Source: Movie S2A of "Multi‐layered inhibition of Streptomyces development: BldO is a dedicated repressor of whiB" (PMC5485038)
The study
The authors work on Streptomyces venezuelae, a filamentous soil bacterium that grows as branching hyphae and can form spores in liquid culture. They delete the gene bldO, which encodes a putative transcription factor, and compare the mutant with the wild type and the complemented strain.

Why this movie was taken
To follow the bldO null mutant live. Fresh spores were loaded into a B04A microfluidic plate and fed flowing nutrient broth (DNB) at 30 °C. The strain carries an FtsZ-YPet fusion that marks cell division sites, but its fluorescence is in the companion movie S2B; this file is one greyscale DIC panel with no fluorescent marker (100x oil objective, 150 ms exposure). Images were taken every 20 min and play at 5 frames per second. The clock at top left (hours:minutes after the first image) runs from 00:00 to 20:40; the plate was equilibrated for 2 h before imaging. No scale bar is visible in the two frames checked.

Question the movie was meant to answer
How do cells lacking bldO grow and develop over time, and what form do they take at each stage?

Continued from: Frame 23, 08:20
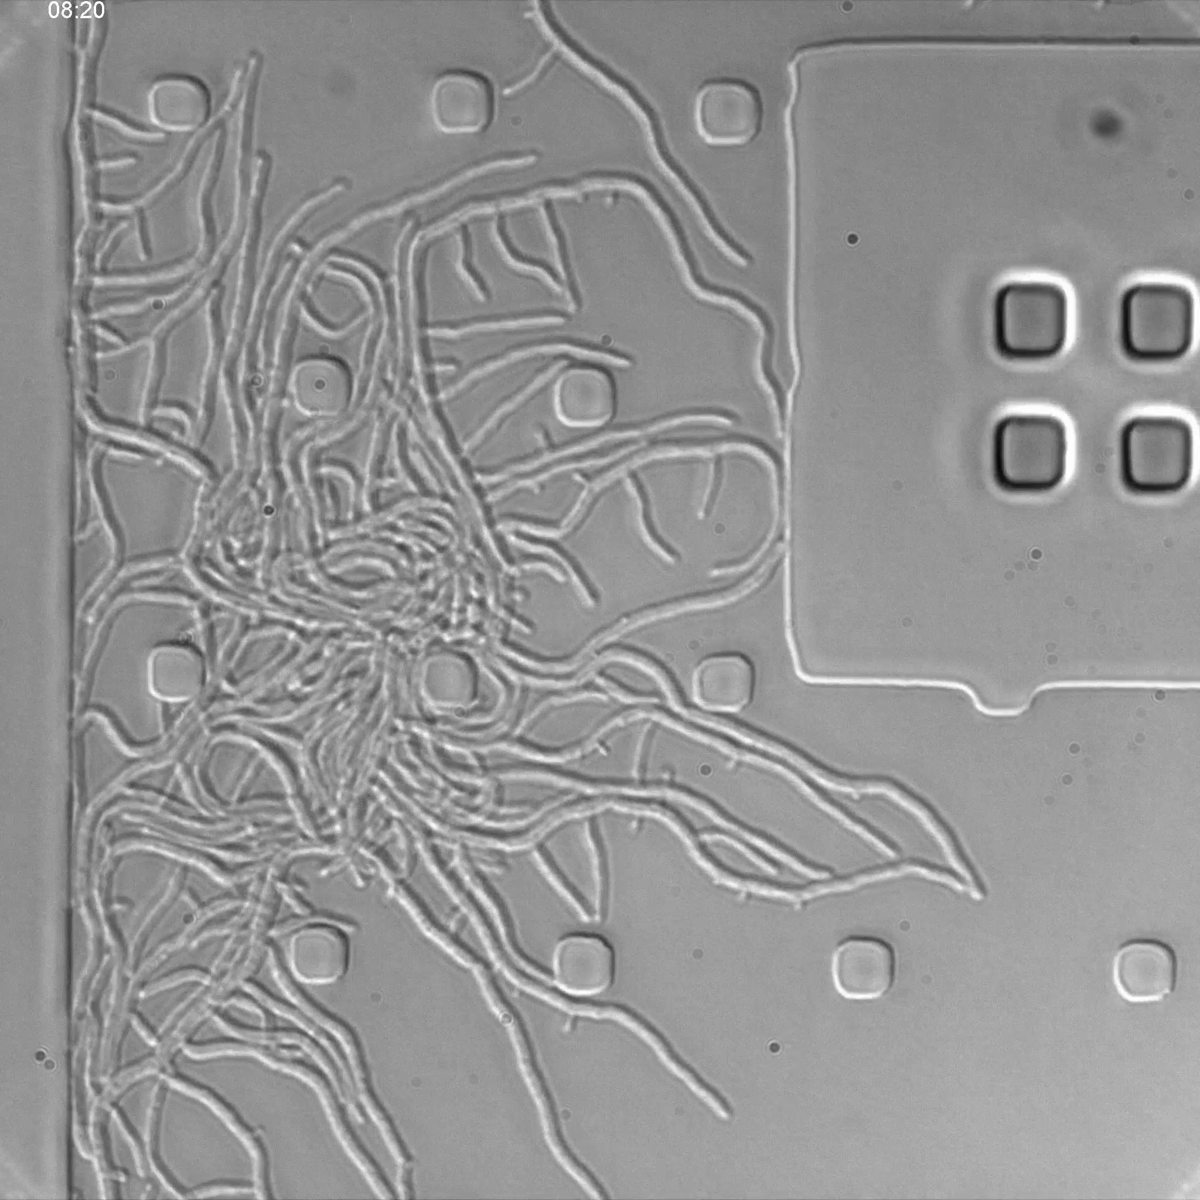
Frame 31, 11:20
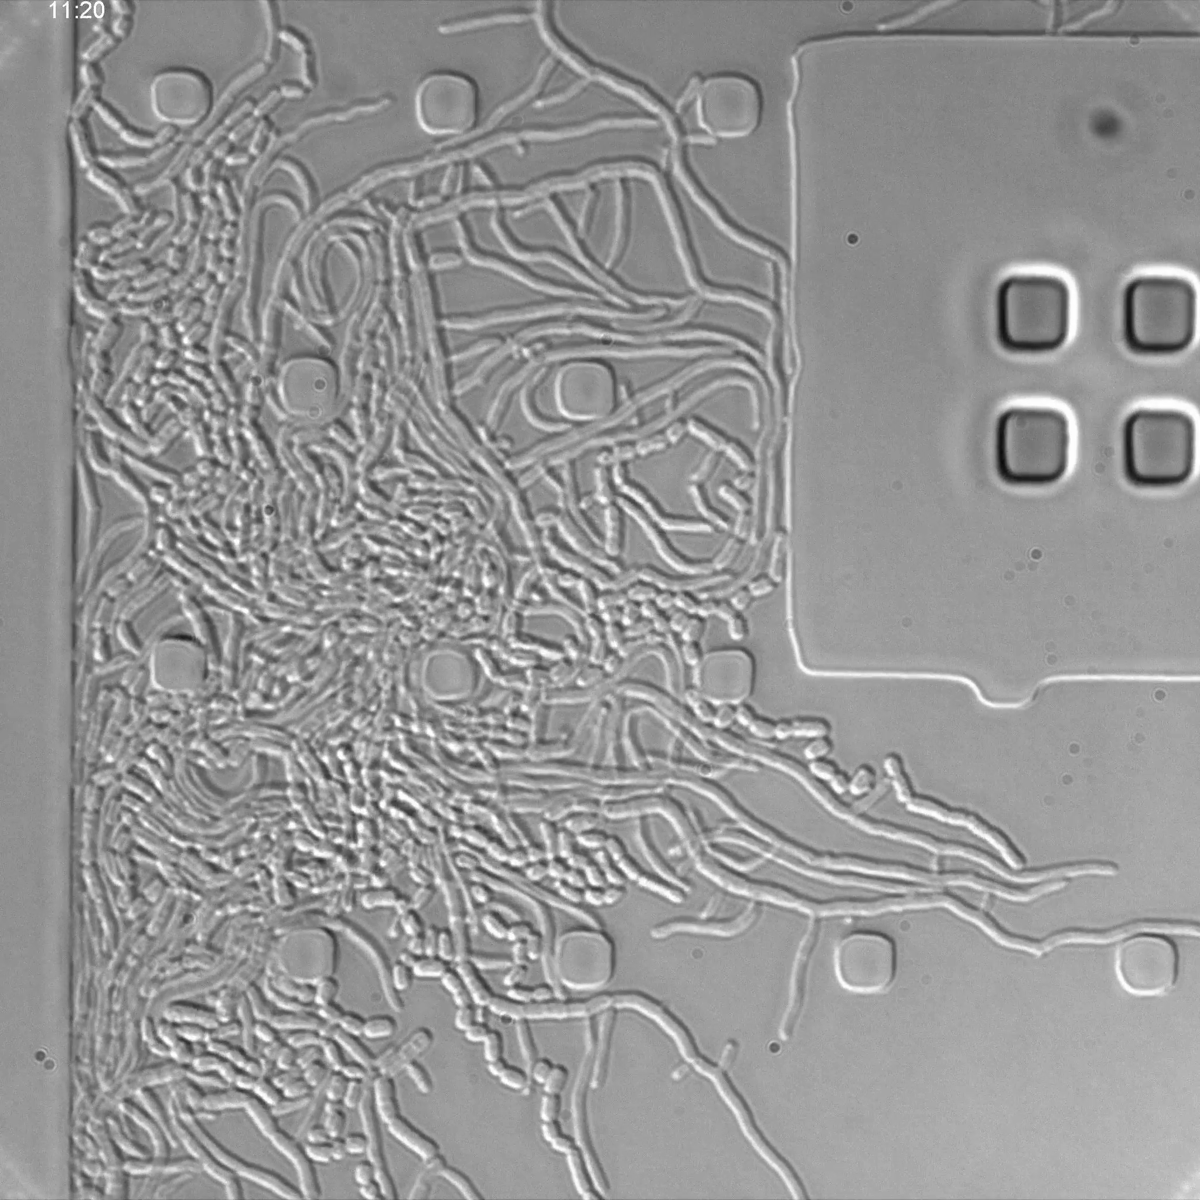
The mutant mycelium has switched part of its hyphae from growth to division, cutting them into spore-like compartments. One hypha below the old centre kinks first, around 09:00. By 09:40 it is beaded, and by 11:20 chains of short rods and ovoids fill the centre, the side-wall region and much of the lower colony. In the companion FtsZ-YPet movie this hypha already carries a ladder of closely spaced rings at 08:20, so division is laid out before the outline changes; rounding and separation of compartments follow. Zigzags suggest sister cells splitting apart and hinging at shared septa. The pieces keep firm outlines, which favours sporulation over lysis, though some are long for spores and still maturing or simply fragments.

The switch is local and seems to end tip growth. The long hypha under the inner chamber, which also has a full ladder, stops lengthening by 09:00, kinks from about 09:40 and then breaks into a chain, while a hypha whose tip lies against its end grows on and leaves the field. The arching hypha stays largely smooth. Since nutrient broth keeps flowing, bulk starvation is an unlikely trigger, and BldO may normally restrain this step.

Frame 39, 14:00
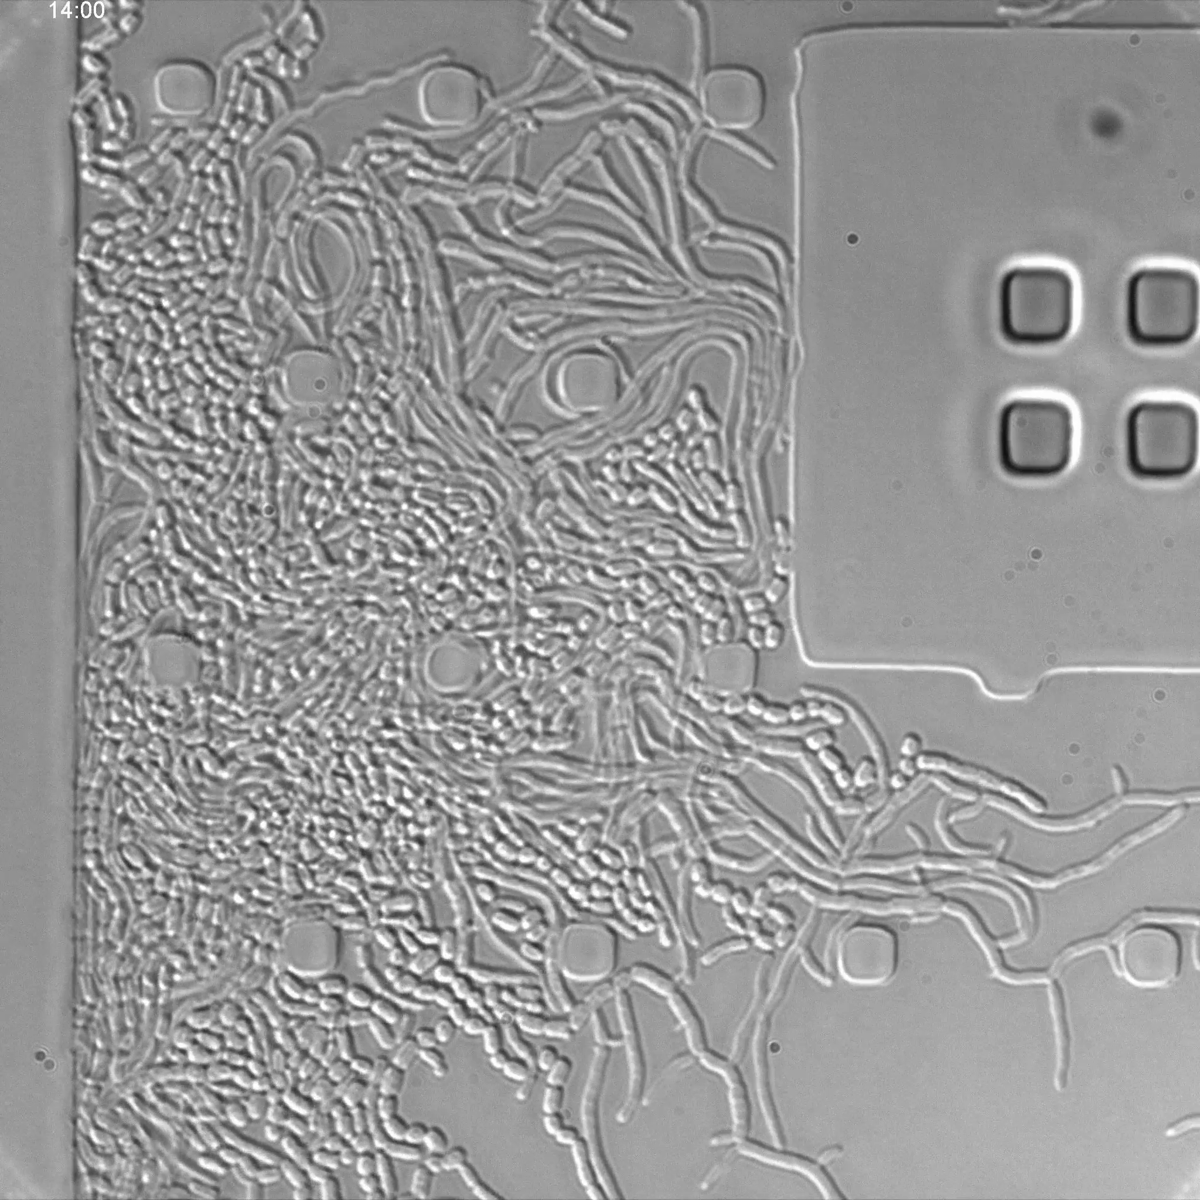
The bldO mutant is converting most of its older mycelium into spore-like cells, hypha by hypha, while its margin still grows. Short rounded cells now pack most of the area between the centre and the side wall. The long pieces I was unsure of at 11:20 mostly become shorter ovoids, including those in the chain beside the lower inner-wall pillar; this favours further septation and rounding over simple breakage. The arching hypha, smooth earlier, is now kinked and segmented near its crest.

One outward hypha shows how fast the form changes once division is prepared. At 12:40 to 13:00 it is unbroken but already faintly cross-lined, and the companion FtsZ-YPet movie shows bright regular rings along it. It is kinked by 13:20, beaded by 13:40 and part of a cluster of ovoids by 14:00. The visible break-up is therefore the last, quick step of a longer process. Adjacent hyphae in the same medium stay smooth, and a new branch among them lengthens and curls from 12:20 onward. Commitment therefore looks local to each hypha or compartment, perhaps reached when WhiA and WhiB, which drive sporulation septation in the wild type, become active there. No spore-like cells clearly germinate.

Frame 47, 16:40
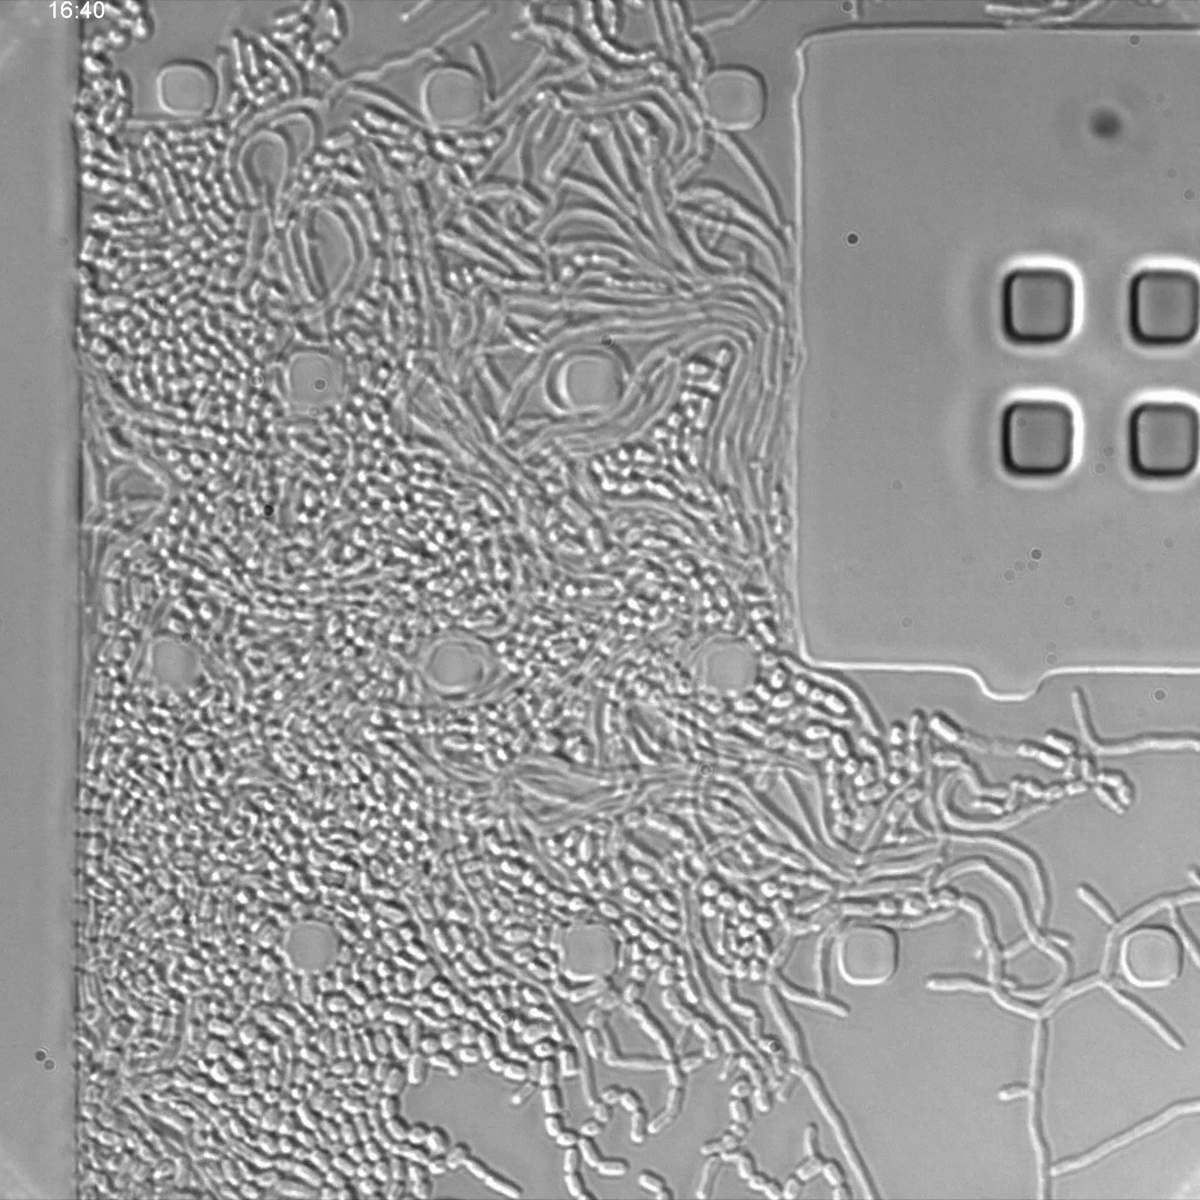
The bldO mutant is carrying sporulation-like division outward into hyphae that were still smooth, while its older products mature. Below the lower pillar, smooth branched hyphae become angular by about 15:00 to 15:20, then zigzag into short rods and beads by 16:40. Beneath the inner chamber, a hypha that crosses the field at 14:00 bends sharply at one point by 15:00, parts there by 15:20 and is a kinked chain by 16:40. The companion FtsZ-YPet movie shows a ladder along its inner part before it bends, so the bend and break fall within a stretch already divided into short compartments.

A second outward hypha beside it has a different fate. It is whole at 14:00 and only a faint ghost at 14:20, far too fast for sporulation. This is probably lysis of one long compartment with few cross-walls; its neighbours keep firm outlines.

In the older mycelium, pieces are shorter and rounder, consistent with spore maturation, though DIC cannot show wall thickening or dormancy.

Growth persists beside this. A branch at the far margin extends out of the field and new side branches appear, while the bundle along the inner wall stays largely smooth. Conversion is still asynchronous, and age or position alone probably does not set it. No germination is evident.

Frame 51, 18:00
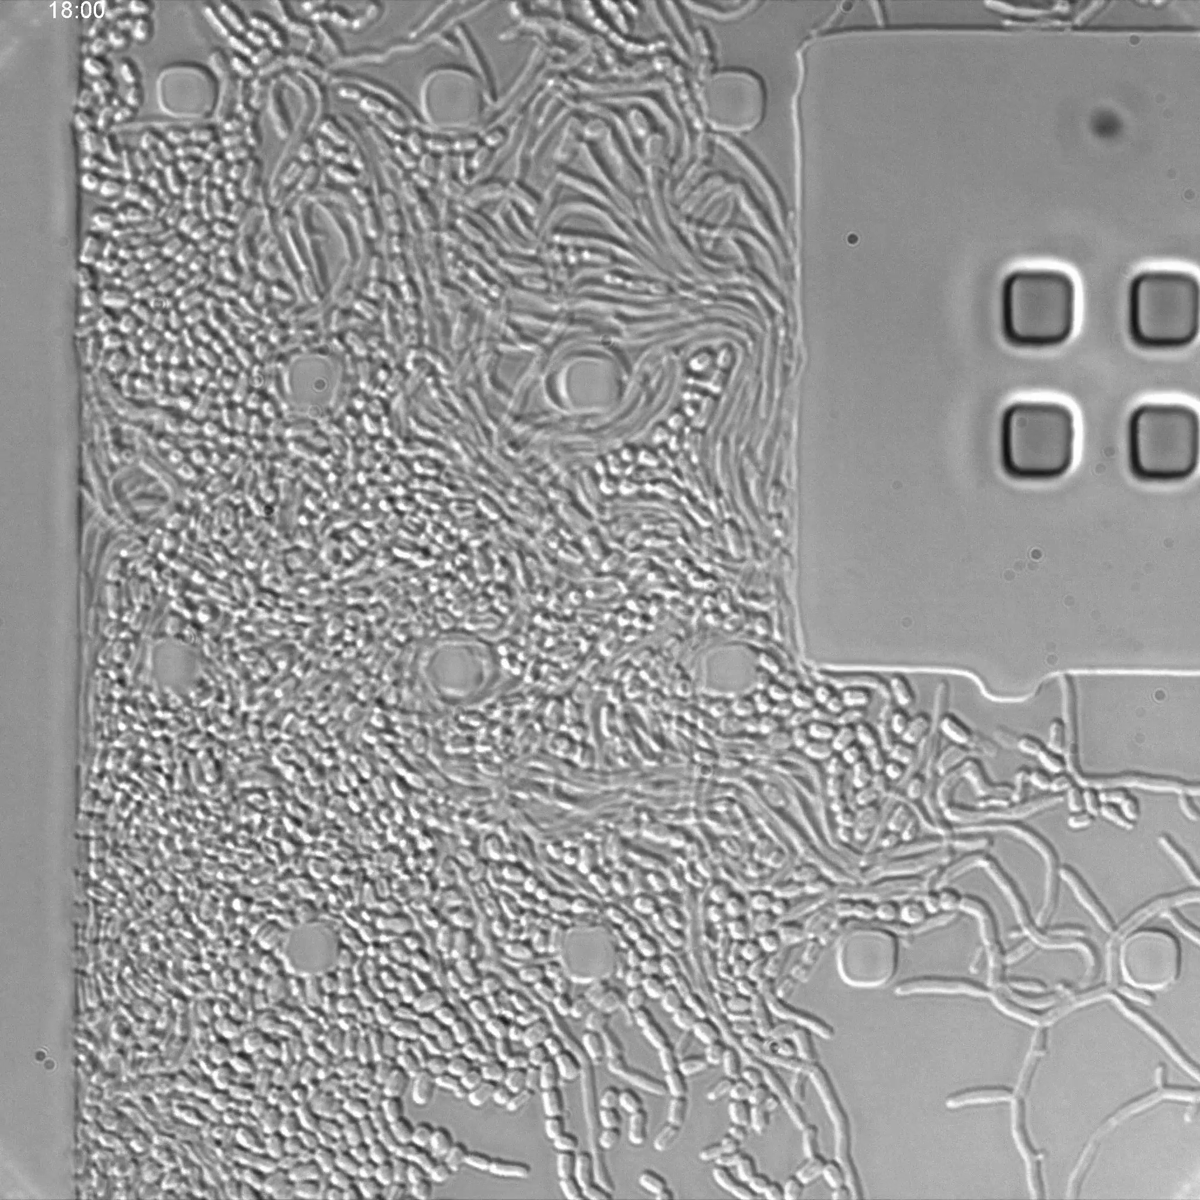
The bldO mutant keeps converting hyphae at its outer edge into spore-like cells, and a few compartments probably die along the way. The hypha curving around the lower corner of the inner wall is smooth at 16:40 and sharply bent by 17:00, with short rods beyond its outer end, but it is still largely unbroken at 18:00. Beside the outer pillar, a faintly segmented hypha becomes a row of distinct ovoids, probably as septa mature and the wall rounds between them.

Next to that pillar, a smooth branch becomes pale and granular by 17:20 and remains a ghost, while its neighbours keep firm outlines. This looks like lysis: lost cytoplasm lowers its optical contrast, and cross-walls probably protect adjoining compartments. A pale gap also persists in the kinked chain under the inner chamber.

Tips still grow at the margin; one reaches the inner chamber wall, and several side branches lengthen. Smooth does not mean uncommitted, however. In the companion FtsZ-YPet movie, regular rings build up along several smooth outer hyphae by 18:00. Conversion remains incomplete in form, and no spore-like cell clearly germinates.

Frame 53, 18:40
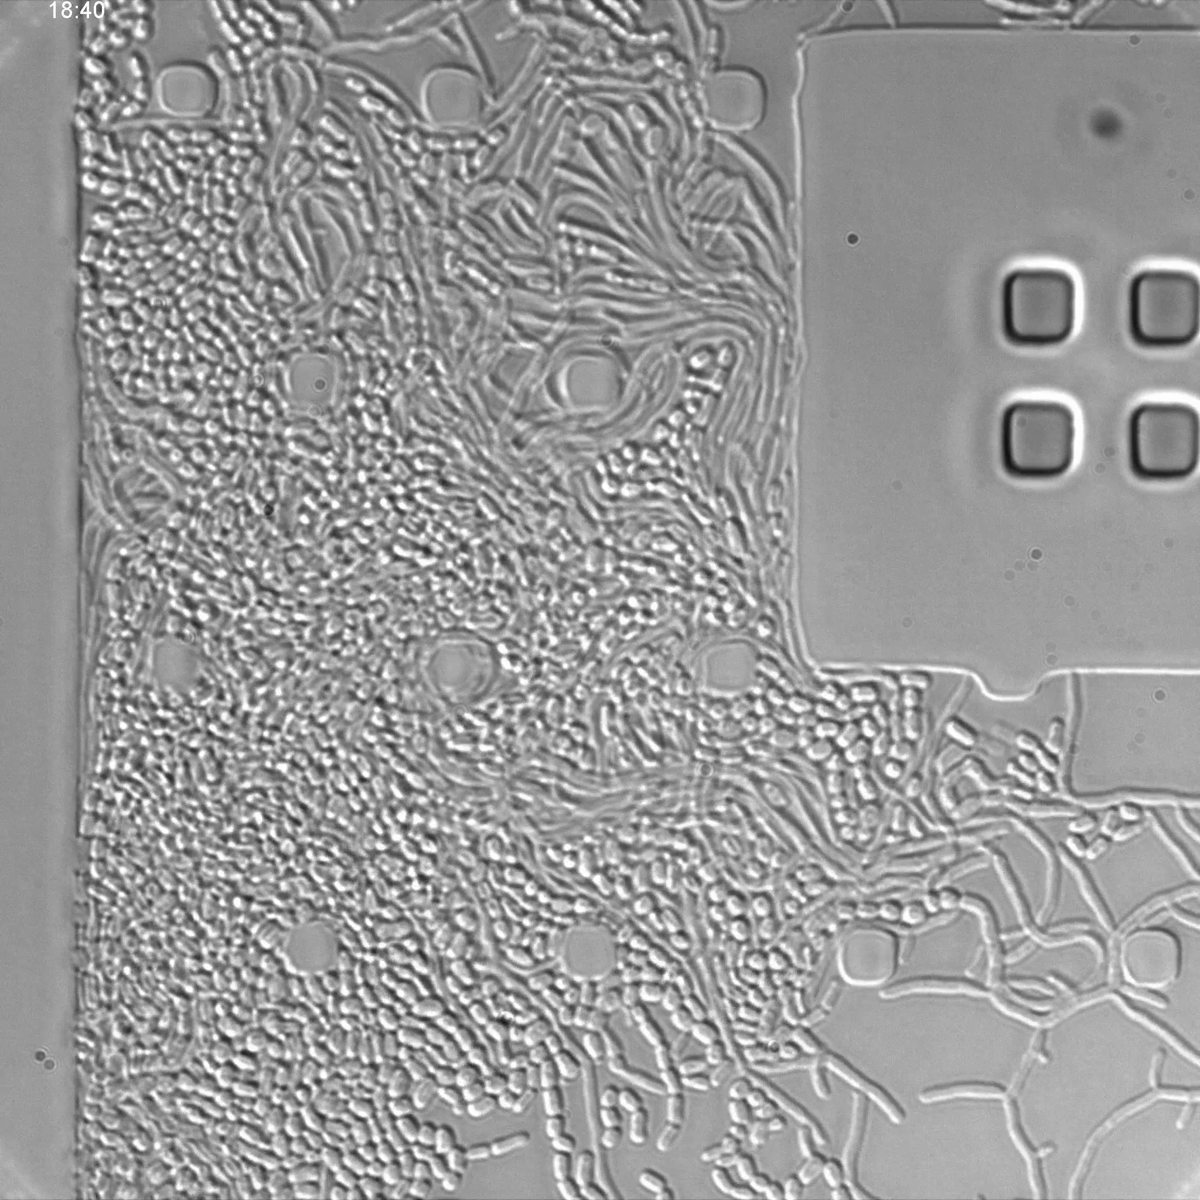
The bldO mutant still has converted hyphae breaking into separate cells beside smooth ones, but even the smooth ones are now close to dividing. Beneath the inner chamber, the kinked chain comes apart into two groups of short cells. Two tips from the outer network extend up to it over the same 40 min, so their pushing may help separate cells already weakly joined at split septa. At the lower corner of the inner wall, the bent hypha breaks into packed rows of short cells, the late and rapid step seen in other hyphae.

The smooth outer hyphae lengthen unevenly. The two tips pointing into open space near the outer pillar gain only about one to one and a half hyphal widths in 40 min. The companion FtsZ-YPet movie shows a ladder of rings in one of them and fainter rows in the other, so their near-arrest fits the stop in extension that accompanies ring assembly in *S. venezuelae* [PMC4852455]. Small side branches on their neighbours still lengthen or appear, so polar growth is not over. A smooth end now projects further below that pillar, but hyphae around it shift, so growth and displacement cannot be separated.

The inner-wall bundle stays largely smooth, and no spore-like cell clearly germinates.

